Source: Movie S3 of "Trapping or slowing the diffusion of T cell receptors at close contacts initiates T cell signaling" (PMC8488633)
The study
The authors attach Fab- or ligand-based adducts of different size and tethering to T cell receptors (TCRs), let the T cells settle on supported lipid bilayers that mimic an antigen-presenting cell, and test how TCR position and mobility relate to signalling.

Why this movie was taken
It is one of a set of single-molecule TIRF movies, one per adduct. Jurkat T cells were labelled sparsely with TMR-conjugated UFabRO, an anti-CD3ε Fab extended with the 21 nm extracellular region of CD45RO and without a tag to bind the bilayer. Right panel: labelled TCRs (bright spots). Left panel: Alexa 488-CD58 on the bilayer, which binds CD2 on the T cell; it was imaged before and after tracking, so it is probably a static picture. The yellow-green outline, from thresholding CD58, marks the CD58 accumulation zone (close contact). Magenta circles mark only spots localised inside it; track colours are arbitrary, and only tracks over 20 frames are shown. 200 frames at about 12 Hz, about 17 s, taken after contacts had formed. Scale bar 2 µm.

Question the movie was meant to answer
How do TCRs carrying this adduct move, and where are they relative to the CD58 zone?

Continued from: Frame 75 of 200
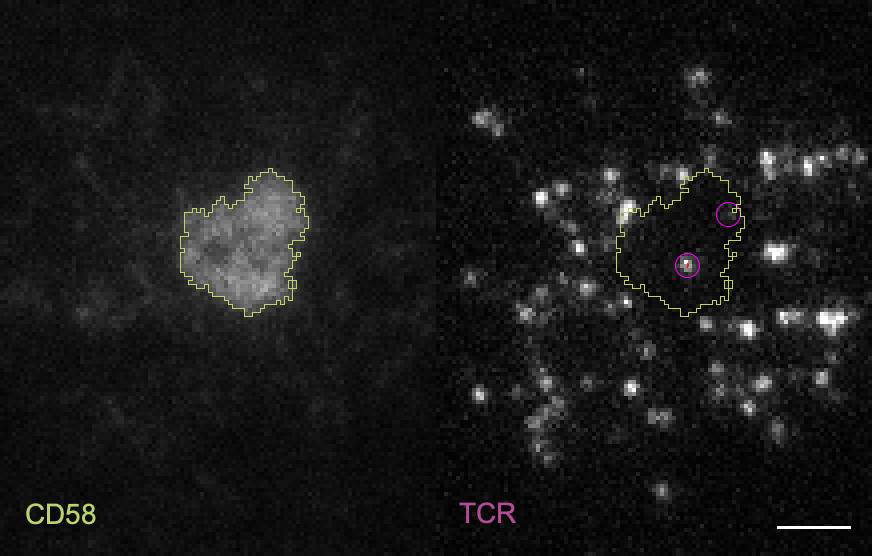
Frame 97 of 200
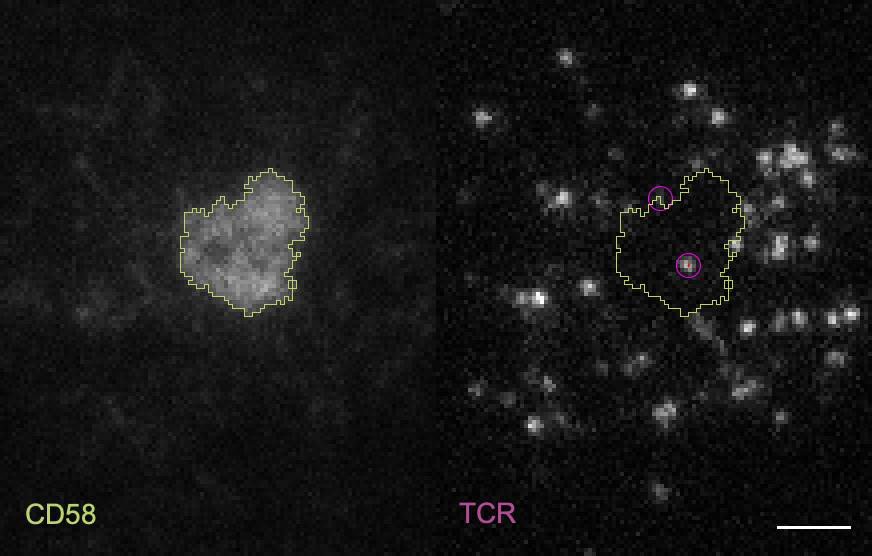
The barrier proves leaky at the crowded flank, where a tall TCR appears to slip into the contact and come back to its edge. Haze just outside the flank at frames 74 and 75 becomes a receptor on the rim at 76 and 77. By 78 it is about 0.3 µm inside, after a step of about 0.4 µm, and until 87 it wanders at 0.4–0.6 µm depth, dim and spread out as a moving molecule would be. It then walks back over frames 88 to 90 and lingers just inside the upper corner until 96, brighter and more compact. It is localised in every frame from 76 to 96, about 1.7 s, and apart from the entry step it moves 0.25 µm per frame or less, as membrane diffusion allows. This makes passing Fab from solution unlikely. The entry step is the weak link, because a bright group sits at the upper corner beside it and could have supplied a different receptor. By 97 it is gone, so leaving or bleaching is not resolved.

The deep molecule stays within about 0.05 µm, extending its stillness to some 3 s from frame 60. That strengthens the case for a held molecule, though not for TCR over adsorbed Fab. The dim molecule inside the opposite flank is not localised after 76, so bleaching, a dark state or exit all remain possible.

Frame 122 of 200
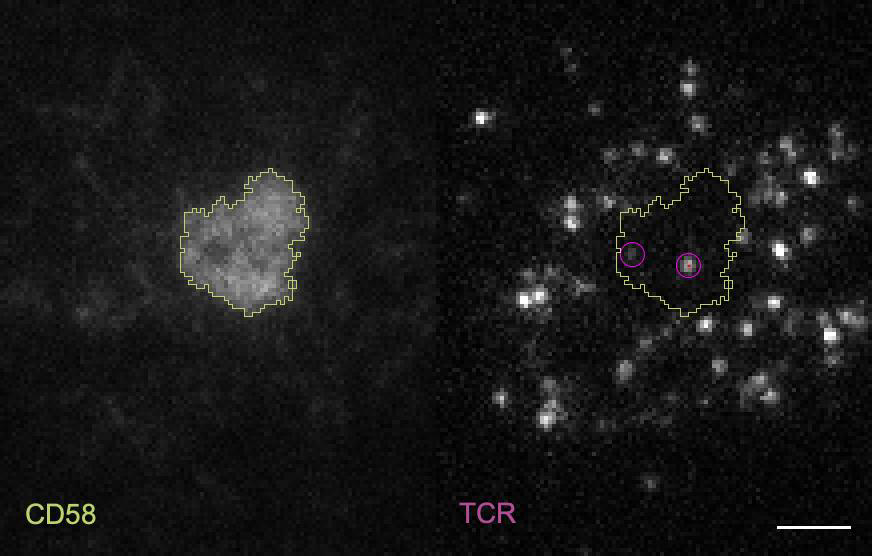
The close contact still excludes the tall TCRs, and its one deep molecule remains held, now for about 5 s since frame 60. The molecule sits roughly 0.1–0.15 µm off its usual place from frame 104 to 113, then returns by 114. A still, bright spot outside the contact shows no matching shift and the excursion lasts most of a second, so stage drift and localisation error are unlikely. A slight wobble around an anchor with some give fits better; it does not diffuse off, and TCR and adsorbed Fab remain indistinguishable.

Receptors keep meeting the border. Weak signal sits across the contact's densely populated edge from frame 97, is localised at the margin once, at 108, and then weakens without going deeper. Others touch the upper corners between 112 and 115 and are soon gone.

Very dim signals also show inside the flank facing away from that dense edge, once at 103 about 0.4 µm deep and again at 122 at a similar depth. Each lasts a single frame with no crossing seen, so a leaked receptor, recovered dye or chance background could explain them.

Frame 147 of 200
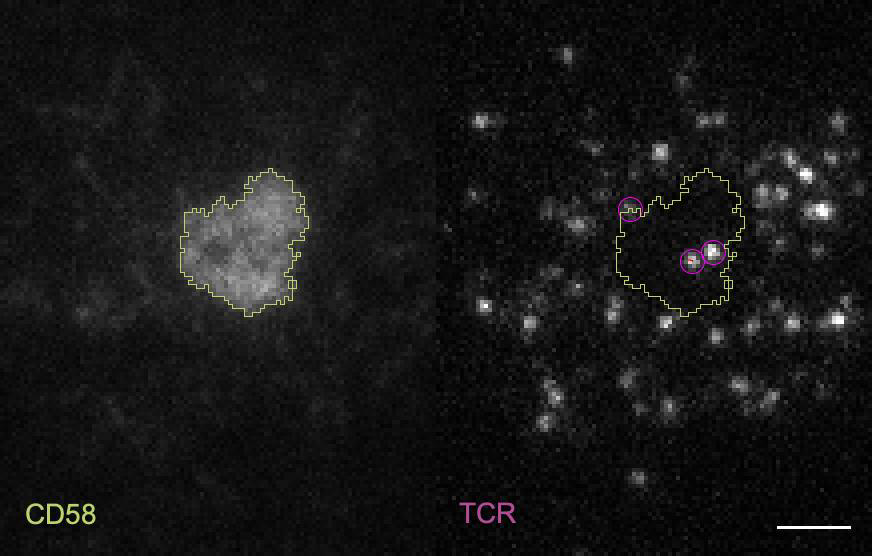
The close contact still excludes most tall TCRs, but a second molecule now appears held inside it. Nothing is there at frame 140; at 141 it is bright and compact, about 0.4 µm within the densely populated flank, and it has not measurably moved by 147. A receptor would have had to cover that distance in one frame and then stop dead, so Fab landing there or a dye recovering from a dark state is more likely, though a quick entry cannot be excluded.

The faint molecule of frame 122 is followed by others, or by itself: dim signal at 125, brighter at 126 and 127 about 0.2 µm further on, then weak again at 129, all 0.4–0.5 µm inside. The steps suit one slowly diffusing, blinking molecule, but the gaps leave room for two, and nothing remains at 130. At an upper corner, signal holds within about 0.05 µm in almost every frame from 140 to 147, right on the outline, so a receptor seems parked across that edge. Contact at the tip is brief.

The deep molecule stays within about 0.2 µm, now over 7 s since frame 60. Its small shift by 135, while a spot outside stays put, suggests an anchor with some give.

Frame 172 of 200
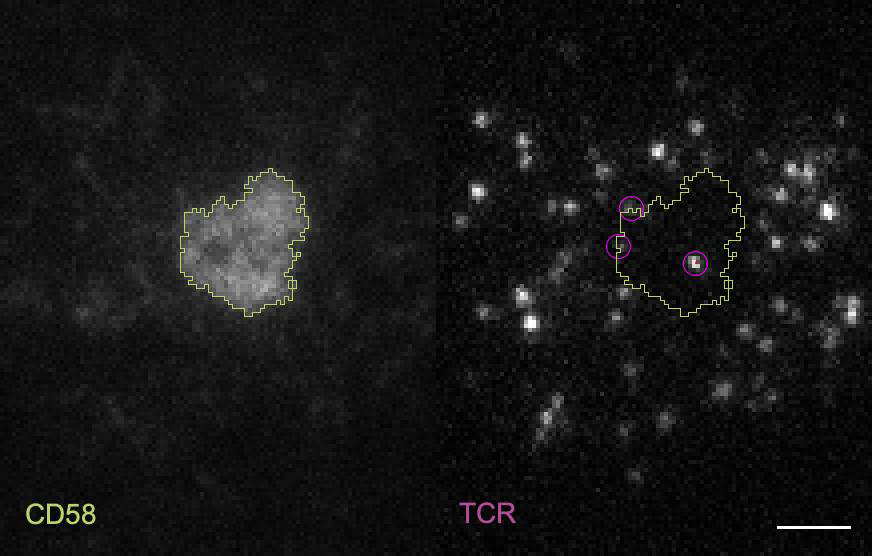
The close contact loses its second interior molecule, while the deep one remains held. The short-lived molecule near the densely populated flank stays bright through frame 150, drops in one step to about a third at 151, keeps that weaker signal in the same place through 153, and is gone at 154. It was therefore seen for about 1.1 s. Losing light in two steps without moving favours bleaching of more than one dye, or overlapping molecules bleaching in turn, over a receptor diffusing out.

The deep molecule shifts about 0.2 µm between frames 155 and 164 and does not return by 172. A bright spot outside the contact shows no matching shift, so drift is unlikely. It has remained visible for over 9 s since frame 60, and such slow creep suits a molecule attached to something that itself moves a little.

Tall TCRs elsewhere keep redistributing outside. Faint signal stays at one point on the upper corner in most frames, probably a receptor held across the edge, and another touches the nearby flank at 171 and 172; none is seen going deeper, which still fits a size barrier.

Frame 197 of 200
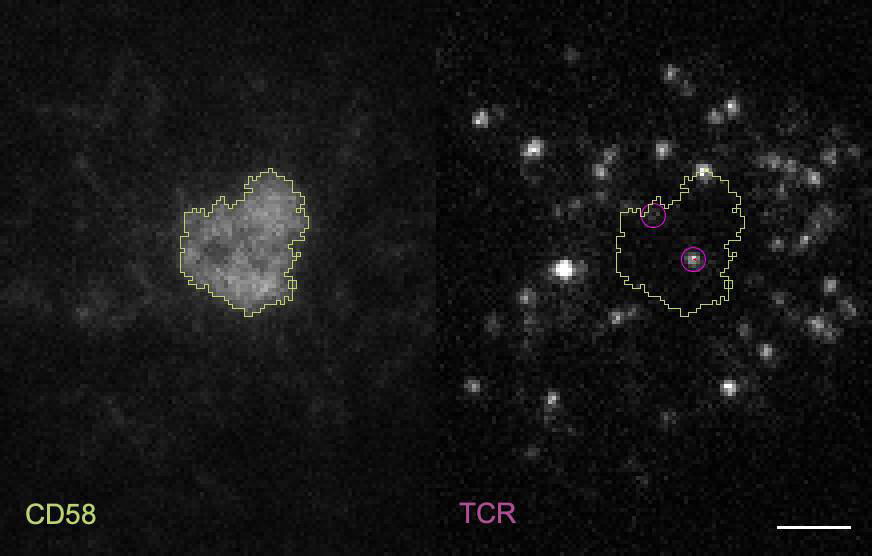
The close contact ends this stretch still nearly free of tall TCRs, with the same deep molecule held inside. Over these two seconds it keeps within about 0.1 µm, and its brightness fluctuates without lasting loss. It has been there for over 11 s since frame 60; a receptor pinned in the gap and stuck Fab still cannot be told apart.

A very dim molecule, or several, now seems to enter by the notched upper margin. It is localised at the edge from frames 174 to 179, about 0.4–0.55 µm inside from 181 to 193, and nearer the edge again, about 0.2 µm in, from 195. It is missed only in scattered frames, and its signal is weak but mostly above the empty interior. A single receptor slipping in and drifting back would fit, but its faintness and the gaps leave successive visitors possible. Meanwhile a bright receptor, or several, reaches the tip at 197 without being localised inside.

More than 1 µm outside, a very bright spot stays within about 0.25 µm from 180 to 197 while flickering, perhaps overlapping receptors, as neighbours rearrange. Overall, a strong but leaky size barrier fits best; signalling was not measured here.

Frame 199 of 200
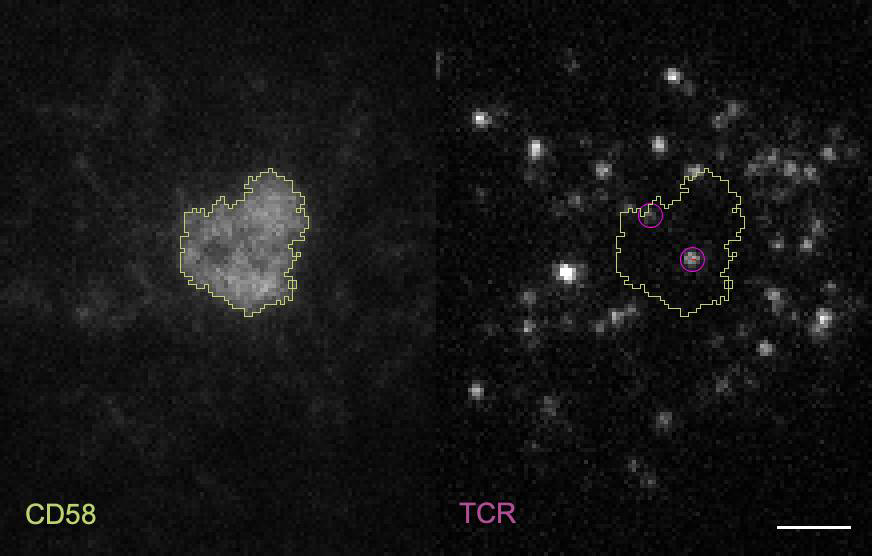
The close contact still holds its deep molecule in place and keeps the other tall TCRs at its border. The deep molecule stays within about 0.05 µm over these two frame steps, extending its residence to some 11.5 s since frame 60. Its brightness changes no more than it has before, so there is no sign of bleaching.

At the tip, the bright receptor slides about 0.2 µm along the outer edge over the two steps, in small moves each frame, and weakens by 199. It probably moved sideways rather than entering, though a neighbour could have replaced it. Near the notch, a dim molecule is localised in all three frames within about 0.1 µm, roughly 0.2 µm inside, making pure noise less likely and a slowed molecule near the rim more likely.

The very bright spot well outside dims at 198 and recovers at 199, so its brightness is not a reliable receptor count. Overlapping receptors, blinking or changing membrane height could explain this.

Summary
In this contact, CD2 on the T cell binds bilayer CD58, probably holding the membranes too close together for a TCR lengthened by the 21 nm CD45RO ectodomain; CD2-stabilised contacts are put at about 15 nm deep [PMC11969063]. The contact had formed before recording, so its assembly is not seen.

Throughout the 17 s, tall TCRs move and regroup outside it, and repeatedly touch or slide along its border. Few localisations appear deeper. One dim molecule wanders inside until 1.3 s, and a dimmer one appears at about 2 s. An apparent dip at 2.3 s is too fast to assign confidently to one receptor. From 6.3 to 8 s one receptor can be followed frame by frame from the crowded rim to 0.4–0.6 µm inside and back to the margin. Another molecule appears within one frame at 11.7 s and bleaches or leaves in place by 12.8 s. A very dim one seems to move in from the notched margin and back after 14.5 s. From 4.8 s to the end, one deep molecule stays within about 0.2 µm of its mean position, creeping slowly.

Labelled receptors outside become sparser, from about 73 to 47 resolved spots per frame, probably largely through bleaching, so late emptiness is weaker evidence of exclusion than the dark interior of the densely labelled early frames.

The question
The movie answers most of it for this one cell. Position is clear: over the first 20 frames, receptors are about six times sparser in the interior than in the surrounding 2 µm. Many rim localisations sit exactly on the outline while the receptor's brightest point lies on or outside it, so they mark contact with the edge rather than entry. In the paper's companion movies, measured the same way, TCRs with the short UFab are at least as dense inside as around the CD58 zone, and so are those with the tagged, bilayer-binding tall Fab. Those comparisons, one cell each, support size as the cause when nothing tethers the receptor to the bilayer. Mobility is mixed. Many outside receptors rearrange within a few frames, while some bright spots stay put. The barrier leaks: the visitor of frames 76–96 keeps moving inside, although a neighbour could have supplied it at the single long entry step and its final exit is not seen. The one long-lived interior molecule is nearly immobile (frames 58–199), but it may be adsorbed Fab, and one molecule cannot define mobility inside. Signalling was not measured.

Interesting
1. The early interior molecule (frames 1–16) and the late one (97, 199) lie within about 0.6 µm of each other, but the early one strays about seven times further in mean square displacement over two thirds of a second. One molecule that later became held is possible; two different ones are simpler. Confidence is low. Fab-treated bilayers without cells would reveal adsorption; a second TCR label would show whether a receptor is present.

2. One flank is crowded at frames 1 and 16 but sparse by 97, while the opposite side remains populated: signal within 1 µm of the crowded flank falls to under a third, against about two thirds on the other side. Receptors may have redistributed, or bleaching may have removed a local pool. Confidence in the change is fairly high, in its cause low. Low-power imaging with a photostable dye, plus a membrane-height map, would help.

3. Some receptors linger or slide at the rim, perhaps slowed where the gap narrows, but immobile spots also occur far outside, so a rim effect is uncertain. Comparing diffusion by distance from the edge for adducts of different heights would test it, with a membrane dye controlling for local topography.

